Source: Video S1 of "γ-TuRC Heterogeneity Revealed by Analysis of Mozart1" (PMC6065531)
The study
Γ-tubulin ring complexes (γ-TuRCs) nucleate microtubules at microtubule organizing centers such as centrosomes. Mzt1 is a γ-TuRC component in human cells, yeast and plants. The authors ask whether the predicted Drosophila homolog, CG42787, associates with the γ-TuRC, and what it does in the animal, using tagged transgenes, biochemistry and mutants.

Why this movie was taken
It is part of the first test of whether CG42787 behaves like a γ-TuRC protein. A living Drosophila embryo at the syncytial stage, when nuclei go through their cycles in a shared cytoplasm, expresses Mzt1 tagged with superfolder GFP from the polyubiquitin promoter (label in frame: pUbq-sfGFP-Mzt1). There is one panel, in greyscale; brightness reports sfGFP-Mzt1, and no second marker is shown. Time-lapse epifluorescence, one image every 15 s, played at 20 frames per second. No clock or scale bar is printed, and the scale is not given.

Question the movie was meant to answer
Where is sfGFP-Mzt1 found in the syncytial embryo, and does its distribution change during the nuclear cycles?

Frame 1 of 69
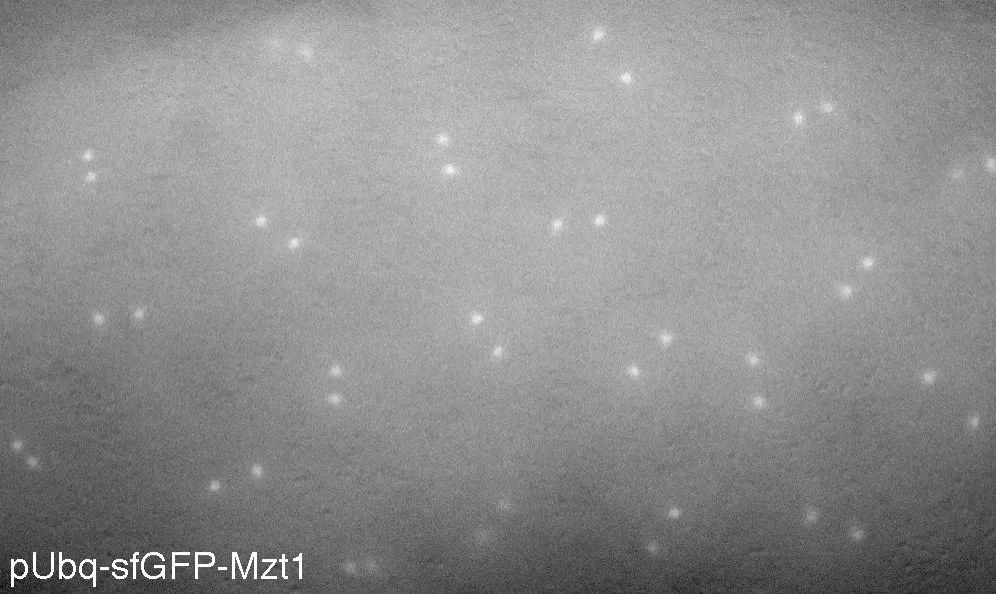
The syncytial Drosophila embryo divides its nuclei in one shared cytoplasm, with no membranes between them, using maternally loaded stores. Each nucleus normally carries two centrosomes that separate around it and then form the poles of its spindle. Around the centrioles lies pericentriolar material, which in other work recruits γ-TuRCs to nucleate microtubules and enlarges or shrinks with the cycle. The experiment asks whether sfGFP-Mzt1 goes to these sites, as a γ-TuRC component should, and whether its amount there changes as the nuclei cycle.

At this moment sfGFP-Mzt1 is concentrated in compact foci above a diffuse haze, which probably combines a soluble cytoplasmic pool with out-of-focus light and yolk autofluorescence. Nearly all foci come in twos, each pair well apart from its neighbours, as expected for two centrosomes per nucleus; with no centrosome or DNA marker, that identity is inferred. Within pairs the foci are already separated, and no spindle-shaped signal or nuclear outline joins them. The nuclei are therefore probably in interphase or approaching mitosis, though one frame cannot fix the stage. The few, widely spaced pairs suggest an early cortical cycle, with more divisions still to come. Fainter pairs toward the edges probably lie out of focus on the curved embryo.

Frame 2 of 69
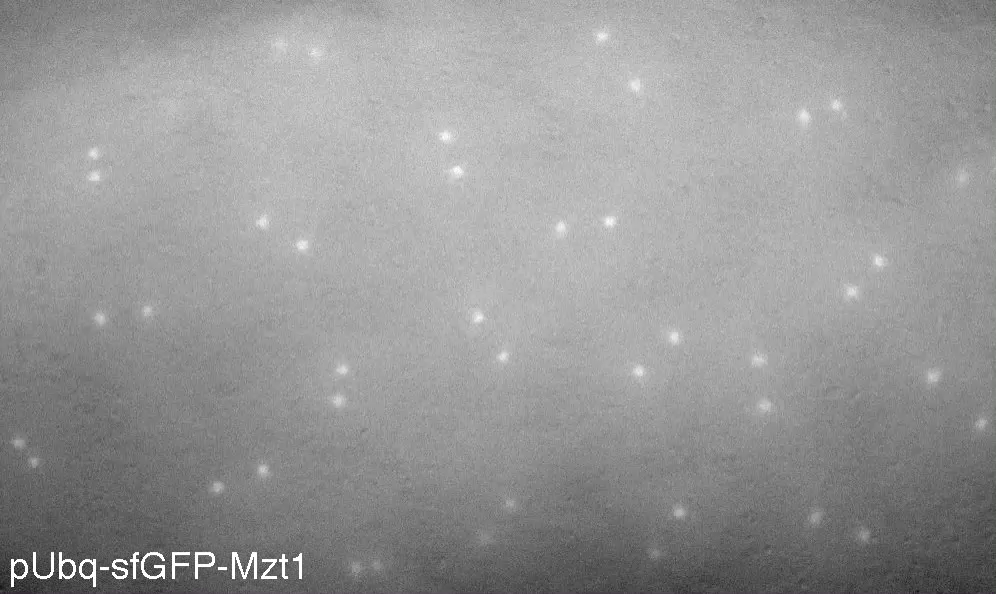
The paired centrosomes are moving apart, which fits early interphase, when sister centrosomes travel around opposite sides of the nucleus before a spindle forms. Within one 15 s interval nearly every clear pair widens, many by about 10 to 20%, a few hardly at all. A small shared drift carries most pairs the same way, but it cannot explain the widening within each pair. Because so many pairs widen together, the nuclei are probably close to synchrony, as expected when cell-cycle regulators act through one cytoplasm.

In other work on these embryos, dynein pulling on astral microtubules and the cortical actin network help drive this separation; neither is visible here. Anaphase spindle elongation could also spread paired poles, and without a DNA or microtubule marker it is not excluded, though no spindle-shaped signal appears. sfGFP-Mzt1 stays in compact foci as they move, with no clear gain or loss, so it travels with the presumed centrosomes.

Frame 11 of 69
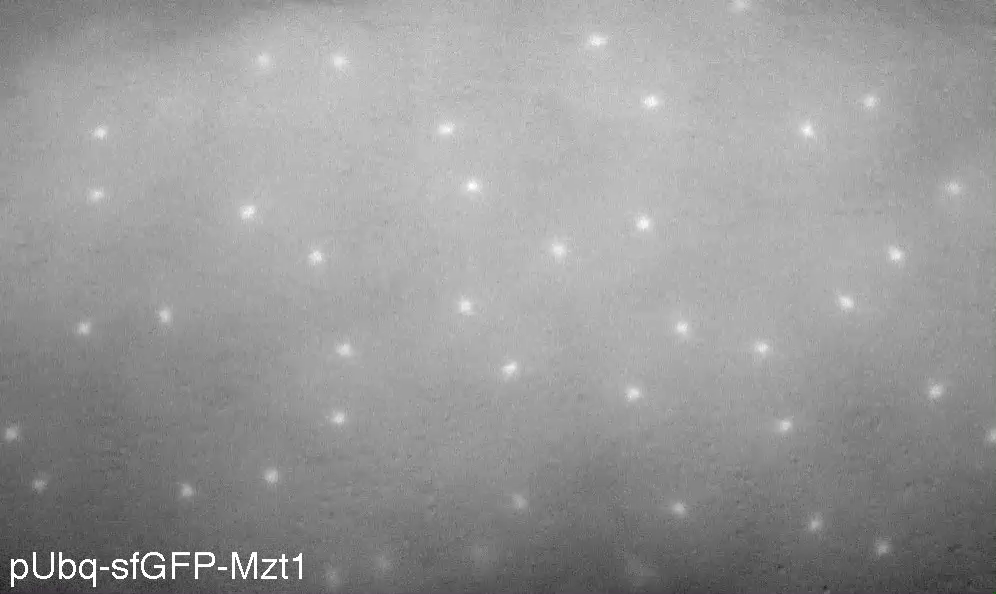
The centrosome pairs are nearing the end of their journey around the nuclei. Over about 2 min 15 s every clear pair widens, mostly 1.6- to 2-fold. The closest pairs widen most, some to well over twice their starting distance, while the widest gain only about a third. Separations therefore converge, and most pairs slow in the second half while laggards keep spreading. A shared limit fits centrosomes reaching opposite sides of similar-sized nuclei, where pulling and pushing forces probably come into balance. This weakens the anaphase alternative: spindle elongation would be less likely to stretch pairs so unequally toward one distance, and each focus stays single.

sfGFP-Mzt1 is accumulating at the presumed centrosomes. Nearly all foci brighten, by about 18% in total signal, while also growing slightly broader against a steady cytoplasmic haze. Better focus would make them narrower, so real recruitment is the likelier cause. Other γ-TuRC proteins also build up on centrosomes during S-phase in these embryos (PMC10898259). No spindle-shaped signal has appeared, so the nuclei are probably in late interphase or prophase.

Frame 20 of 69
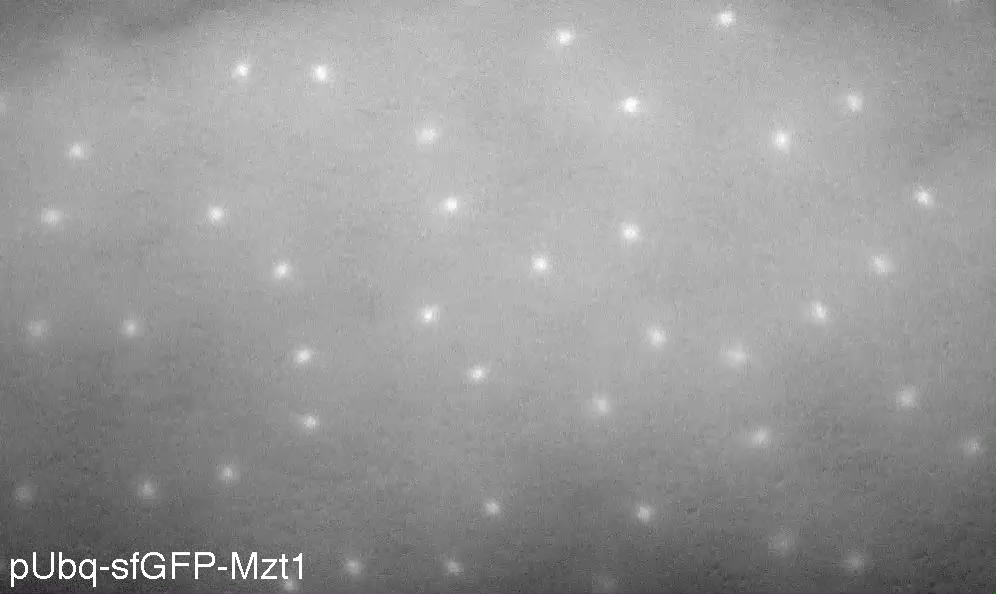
The centrosomes have nearly finished separating and now hold position, probably on opposite sides of their nuclei as the embryo approaches or enters mitosis. Over this 2 min 15 s most clear pairs widen only by about 5 to 20%, and a few stay level or close slightly, against 1.6- to 2-fold before. Most pair axes keep their orientation while the cortex drifts as a whole, so outward pulling is probably now balanced by tethering to the nucleus or a forming spindle. This supports the shared limit proposed earlier.

sfGFP-Mzt1 keeps accumulating at the presumed centrosomes. Until the last 15 s nearly all foci gain signal, by about a further 19%, while broadening slightly and with the haze unchanged, which fits continued γ-TuRC recruitment to growing pericentriolar material. In the newest frame foci toward the sides blur and dim, probably from defocus. The region between sister centrosomes is no brighter than the gaps between unrelated ones, so no spindle labelling is detectable yet; prophase and early mitosis cannot be told apart.

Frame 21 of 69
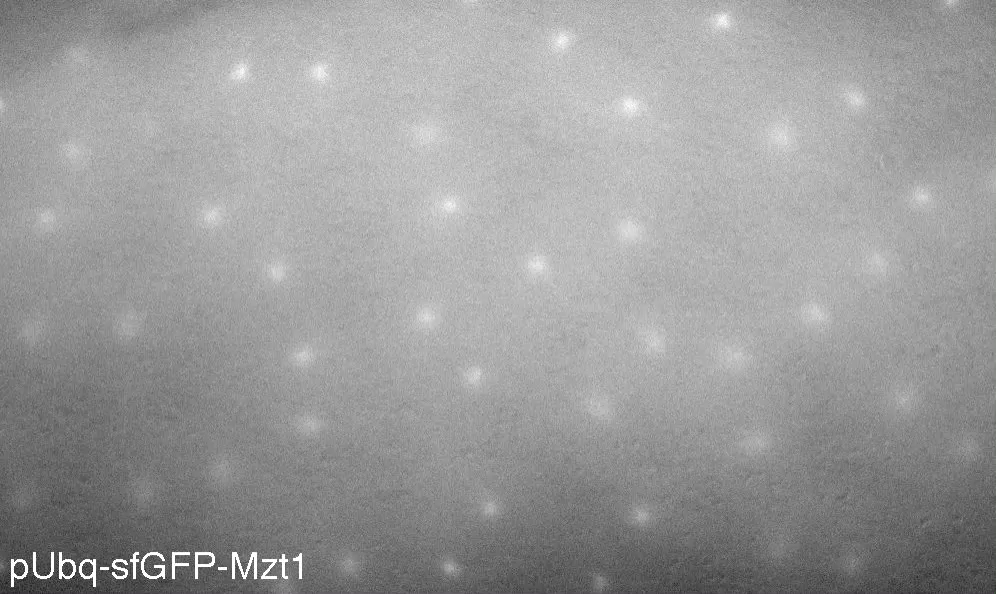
The centrosomes hold their places around the nuclei, so the system has changed little in these 15 s. Separations within clear pairs stay within about 5% of their previous values while the cortex drifts slightly as a whole, which extends the balance of forces described earlier.

sfGFP-Mzt1 foci become dimmer and more diffuse, but this probably does not report γ-TuRC loss. The change is abrupt and uneven: several foci toward the upper part of the field stay compact while many lower and lateral ones blur, and a faint focus near the upper edge becomes visible. A shift of the curved cortex relative to the focal plane explains this best, although a small real decrease cannot be excluded. Mitotic exit, when pericentriolar material shrinks in other work, is not supported by this evidence: no poles move apart, no focus splits, and no spindle-shaped signal appears. The nuclei probably remain in prophase or early mitosis.

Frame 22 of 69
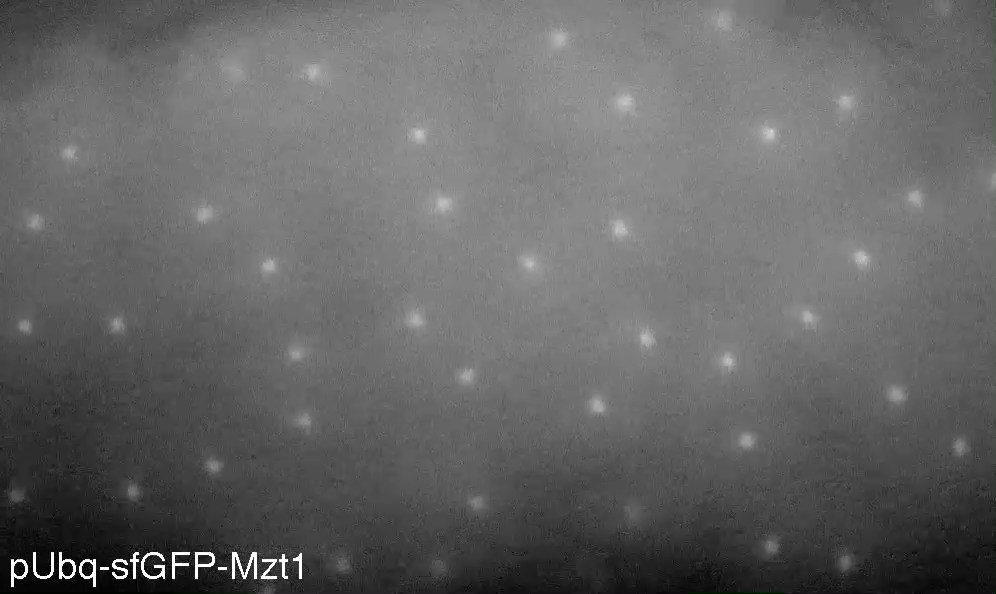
The centrosomes still hold their places around the nuclei, and sfGFP-Mzt1 remains on them. Foci that had blurred along both sides of the field are compact again within 15 s, while several that had been sharp near the upper and lower edges now blur. This exchange is best explained by the focal plane moving through centrosomes at different depths. On average the foci regain nearly all the signal they had before blurring, so the dimming was not a loss of γ-TuRC material. The haze darkens in a single step by nearly the same amount everywhere, without a loss of contrast. That is an offset in recording or display, not movement of cytoplasmic Mzt1.

Most pairs keep their separation within about 5% and their orientation while the cortex drifts together, so outward and restraining forces probably remain balanced. Each sharp focus is still single and no spindle-shaped signal appears, which leaves prophase and early mitosis both possible.

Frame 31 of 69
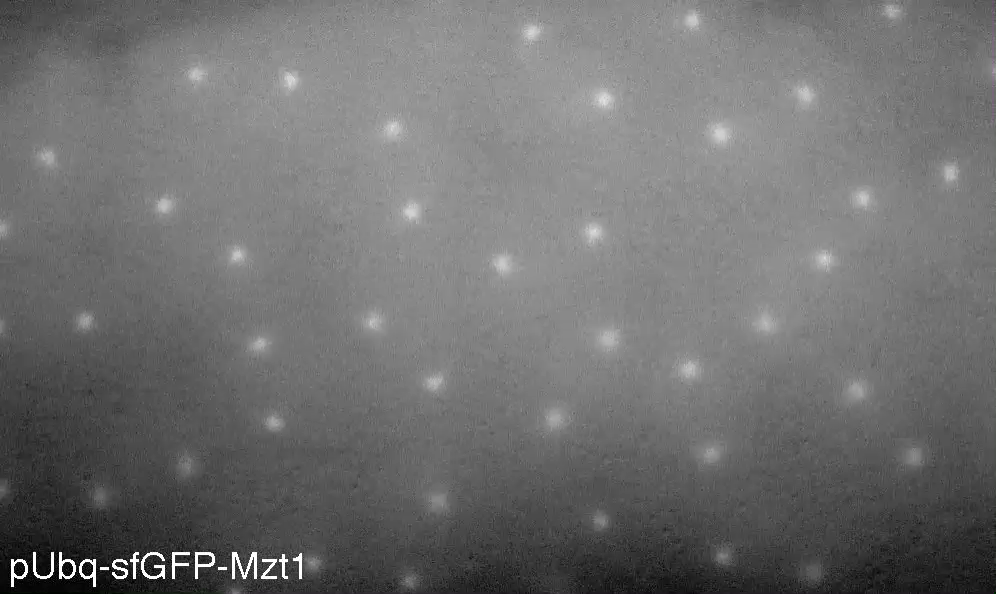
The centrosomes resume a slow outward movement after their near standstill, which probably reflects the start of spindle assembly. Over 2 min 15 s most clear pairs widen by about 5 to 18%, and one central pair stays level. The widening is gradual and pair axes change little, while the cortex keeps drifting. The earlier balance of forces was therefore a pause, not a fixed limit. In other work on these embryos, poles also reach a temporary steady state in prophase and separate further after nuclear envelope breakdown (PMC3069073). A rapid, shared anaphase elongation is not evident.

sfGFP-Mzt1 stays on the presumed centrosomes, and several foci in the upper part of the field look broader while remaining bright, as expected if pericentriolar material holds more γ-TuRC. Lower-right foci blur and partly recover, which is probably focus. Toward the end a very faint haze begins to rise between sister centrosomes but not between unrelated neighbours. Tagged Mzt1 may be entering the spindle region as the nuclear envelope opens, so prometaphase is a reasonable guess.

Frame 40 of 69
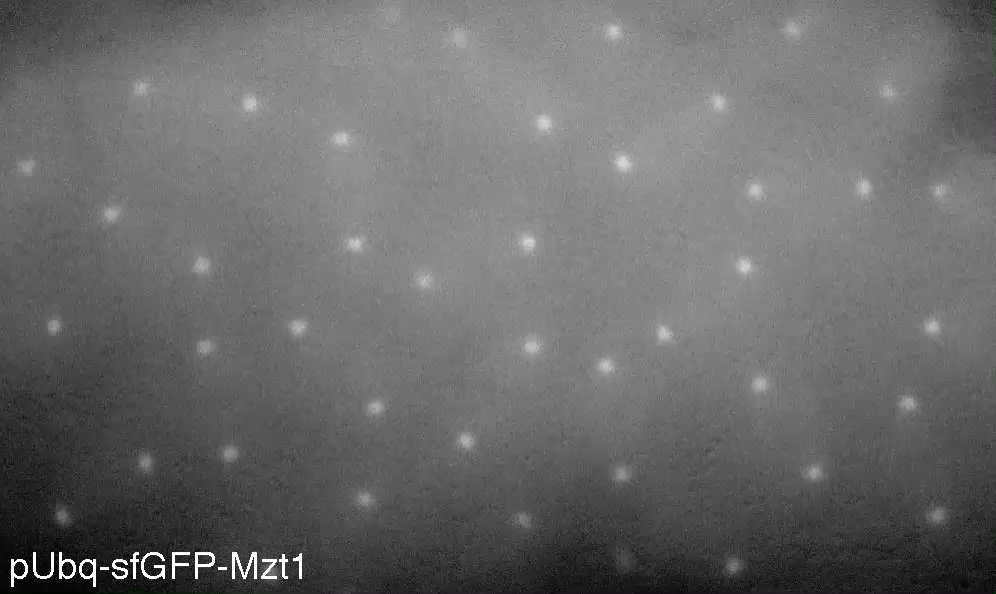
The spindle poles now move apart faster, which probably reflects the bipolar spindle growing to its metaphase length during prometaphase. Nearly all clear pairs widen by about 10 to 30%, and one by nearly 40%. Many hardly move for the first 30 to 45 s, then widen steadily at about 3% per 15 s. Pair axes mostly keep their direction, as expected if poles are pushed or pulled along forming spindles. General stretching cannot explain this: centrosomes near the right edge drift left at least twice as far as those near the left edge, so the cortex shortens by about 8% along its long axis, perhaps by contraction. Anaphase is less likely, because the spindle-shaped signal is only now forming.

Faint spindle-shaped haze becomes clear between sister poles and is absent between unrelated neighbours. It could be γ-TuRC on spindle microtubules, where augmin recruits it in other work (PMC6959987), or soluble Mzt1 in the spindle region. The foci brighten until about the middle of the interval and then begin a slight decline, so sfGFP-Mzt1 is near its maximum at the poles. Each focus is still single.

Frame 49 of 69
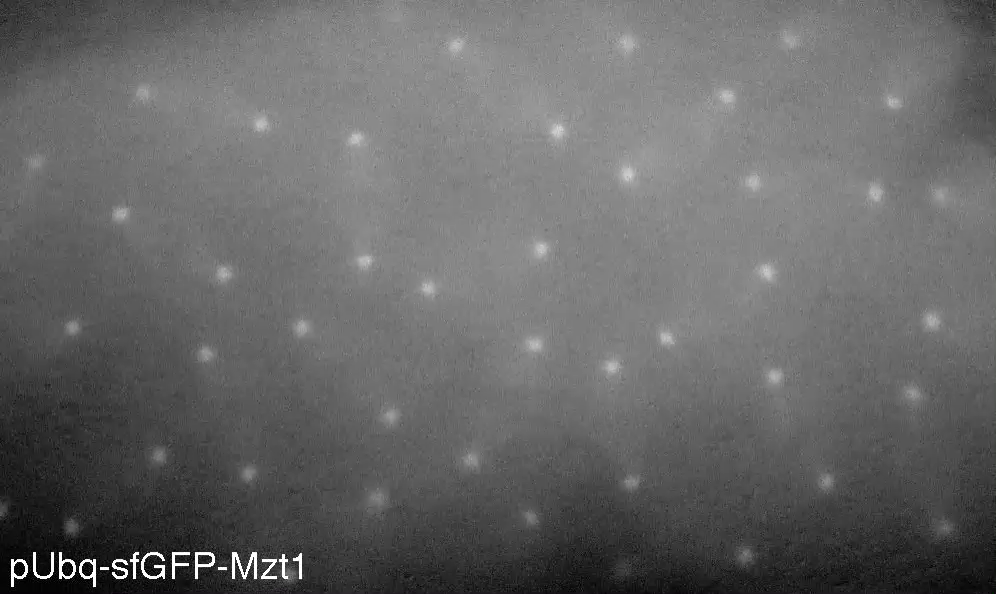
The spindles settle toward a steady length, which probably corresponds to metaphase. Over 2 min 15 s most clear pairs widen by another 7 to 16%, with much of this in the first 45 s; the pace then falls to about 1% per 15 s. In other work on these embryos, the spindle holds a steady length before anaphase elongation, averaging about 80 s in cycle 12 (PMC3080273), while outward sliding of microtubules is balanced. Meanwhile many poles of neighbouring presumed spindles come closer together, so the pairs are lengthening into the shared cytoplasm rather than being carried by stretching of the cortex.

sfGFP-Mzt1 remains in single, compact foci that lose about 9% of their signal, which fits early release of γ-TuRC or slight defocus. A faint spindle-shaped haze now lies between nearly all measurable sister poles. It is stronger toward each pole and weaker at the centre, as two half-spindles around a chromosome plate would look, though chromosomes are not visible. It is absent between unrelated poles, which argues against general out-of-focus haze. Whether it is microtubule-bound γ-TuRC or soluble Mzt1 remains open.

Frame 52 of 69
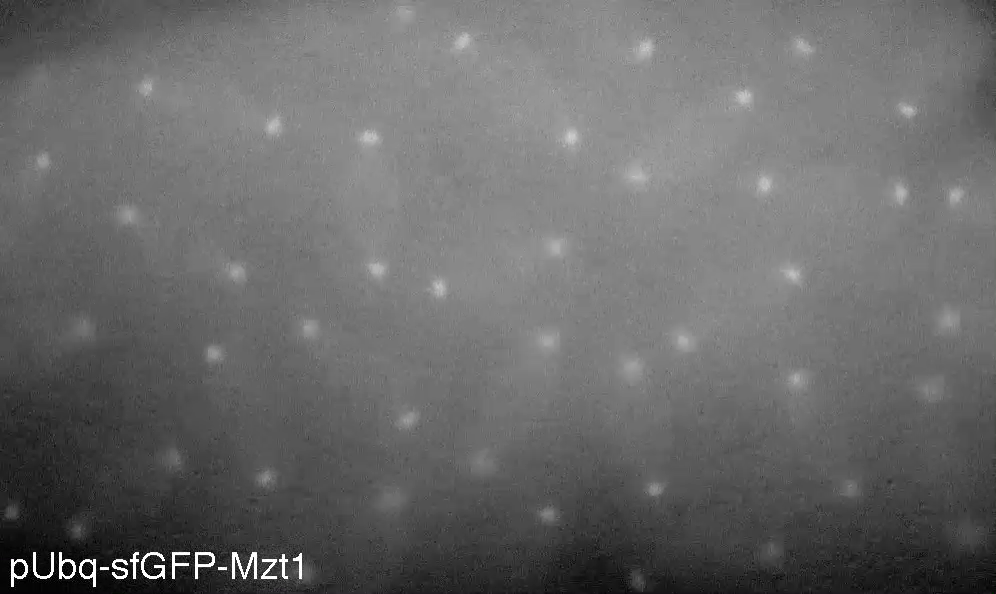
The spindle poles begin to move apart faster again, which probably marks the start of anaphase elongation. In 45 s nearly all clear pairs widen by about 3 to 12%, at around twice the pace of the preceding minute. The cortex now drifts right and stretches slightly, by around 1 to 2%, reversing the earlier compression; this contributes a little, but most pairs widen more than that. In other embryos anaphase elongation begins when poleward flux is switched off and sliding interpolar microtubules push the poles outward (PMC3080273); that mechanism is not visible here.

A few sharp sfGFP-Mzt1 foci change from round to elongated, and the clearest lie roughly across the axis of their own pair. That orientation argues against simple blur. It may be pericentriolar material flattening under astral pulling, or the two centrioles at each pole beginning to separate. No focus is yet resolved into two. Lower and right-hand foci become diffuse, probably from defocus, so Mzt1 loss cannot be judged there. The spindle-shaped haze persists between sister poles, still stronger toward the poles than at the centre.

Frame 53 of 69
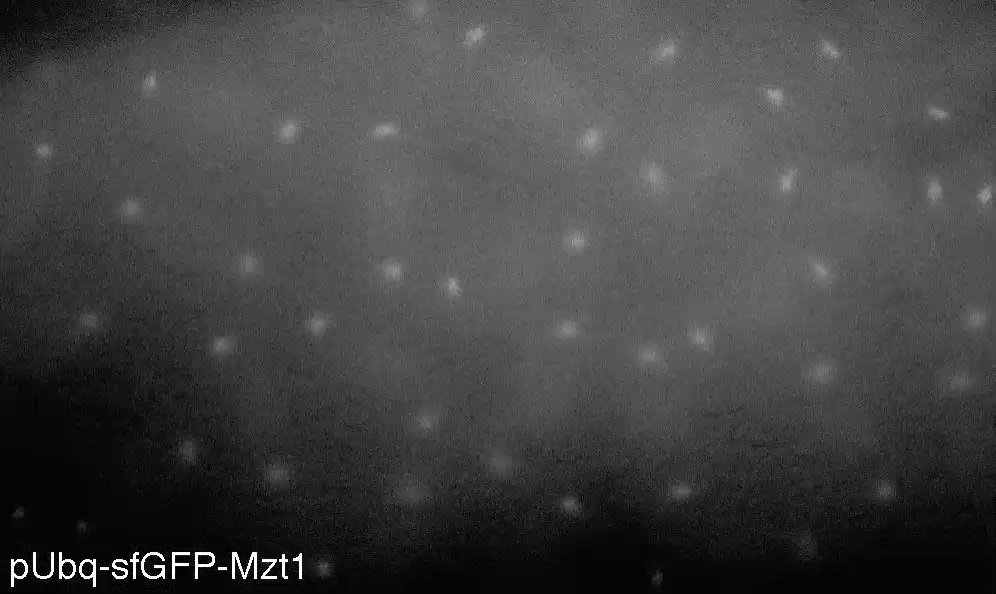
The spindles elongate abruptly, as expected of anaphase, and the centrosomes at their poles are probably starting to split for the next cycle. Within 15 s most presumed pole pairs widen by about 5 to 10%, much faster than before. The cortex also stretches by roughly 3% along its long axis, with centrosomes at the right moving much farther than those at the left, but this explains only a minor part of the widening. The haze between sister poles changes shape too: it was stronger near the poles and is now strongest midway. Material may be gathering on the midzone between separating chromosome sets, though focus also shifted.

Many sharp sfGFP-Mzt1 foci in the upper half become clearly elongated, and a few near the right edge look almost two-lobed. The clearest lie across their own spindle's axis, so neither drift nor stretch explains them. Separating centrioles that each keep γ-TuRC would fit, though pericentriolar material being pulled apart remains possible. The general haze drops by a nearly uniform step, a recording or display offset rather than Mzt1 loss; a brief pause in recording is not excluded, so the true speed is uncertain.

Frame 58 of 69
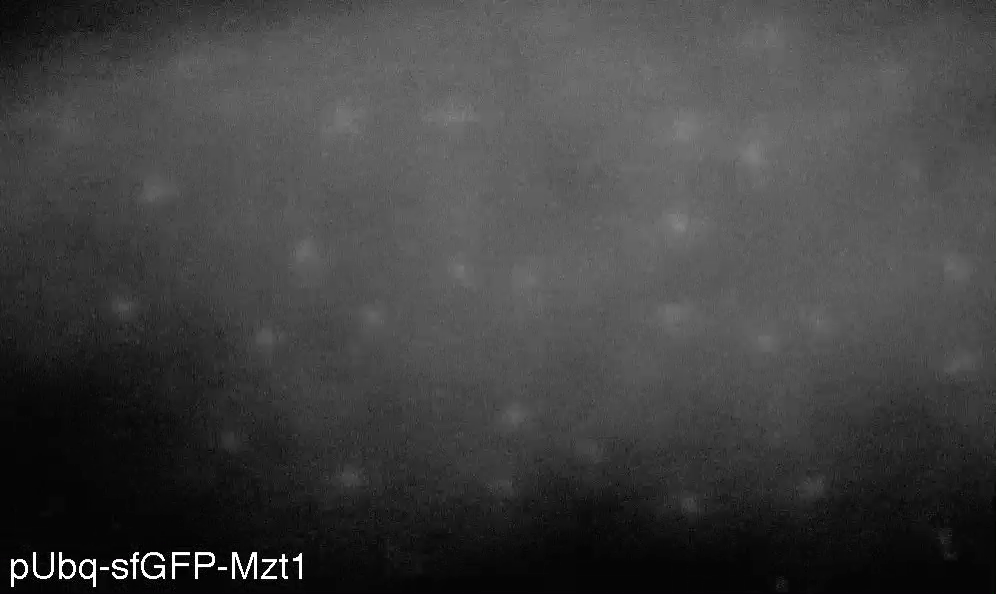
The spindles have probably reached their full length, so the embryo appears to be leaving anaphase for telophase. Clear presumed pairs widen by about 7 to 12% during the first 30 to 45 s and then level off, even though the cortex keeps stretching along its long axis. That stretch reaches roughly 14% over 75 s, with centrosomes on the right carried several times as far as those on the left. Once it is allowed for, the spindles themselves gain only about 6%, nearly all in the first 30 s. Cortical relaxation or flow of the shared cytoplasm probably drives the stretch. The haze between sister poles shrinks to a narrower central patch and thins near the poles, consistent with a telophase midzone, though it cannot be identified without a microtubule marker.

Most sharp foci become elongated across their pair's axis, and one near the top lengthens into a bar or shallow arc. This strengthens the case for separating centrioles or stretched pericentriolar material, though still without two clean foci. sfGFP-Mzt1 foci first sharpen, then fade and blur almost everywhere, most abruptly in the last 15 s. Defocus best explains this abrupt blurring; it may hide γ-TuRC release at mitotic exit.

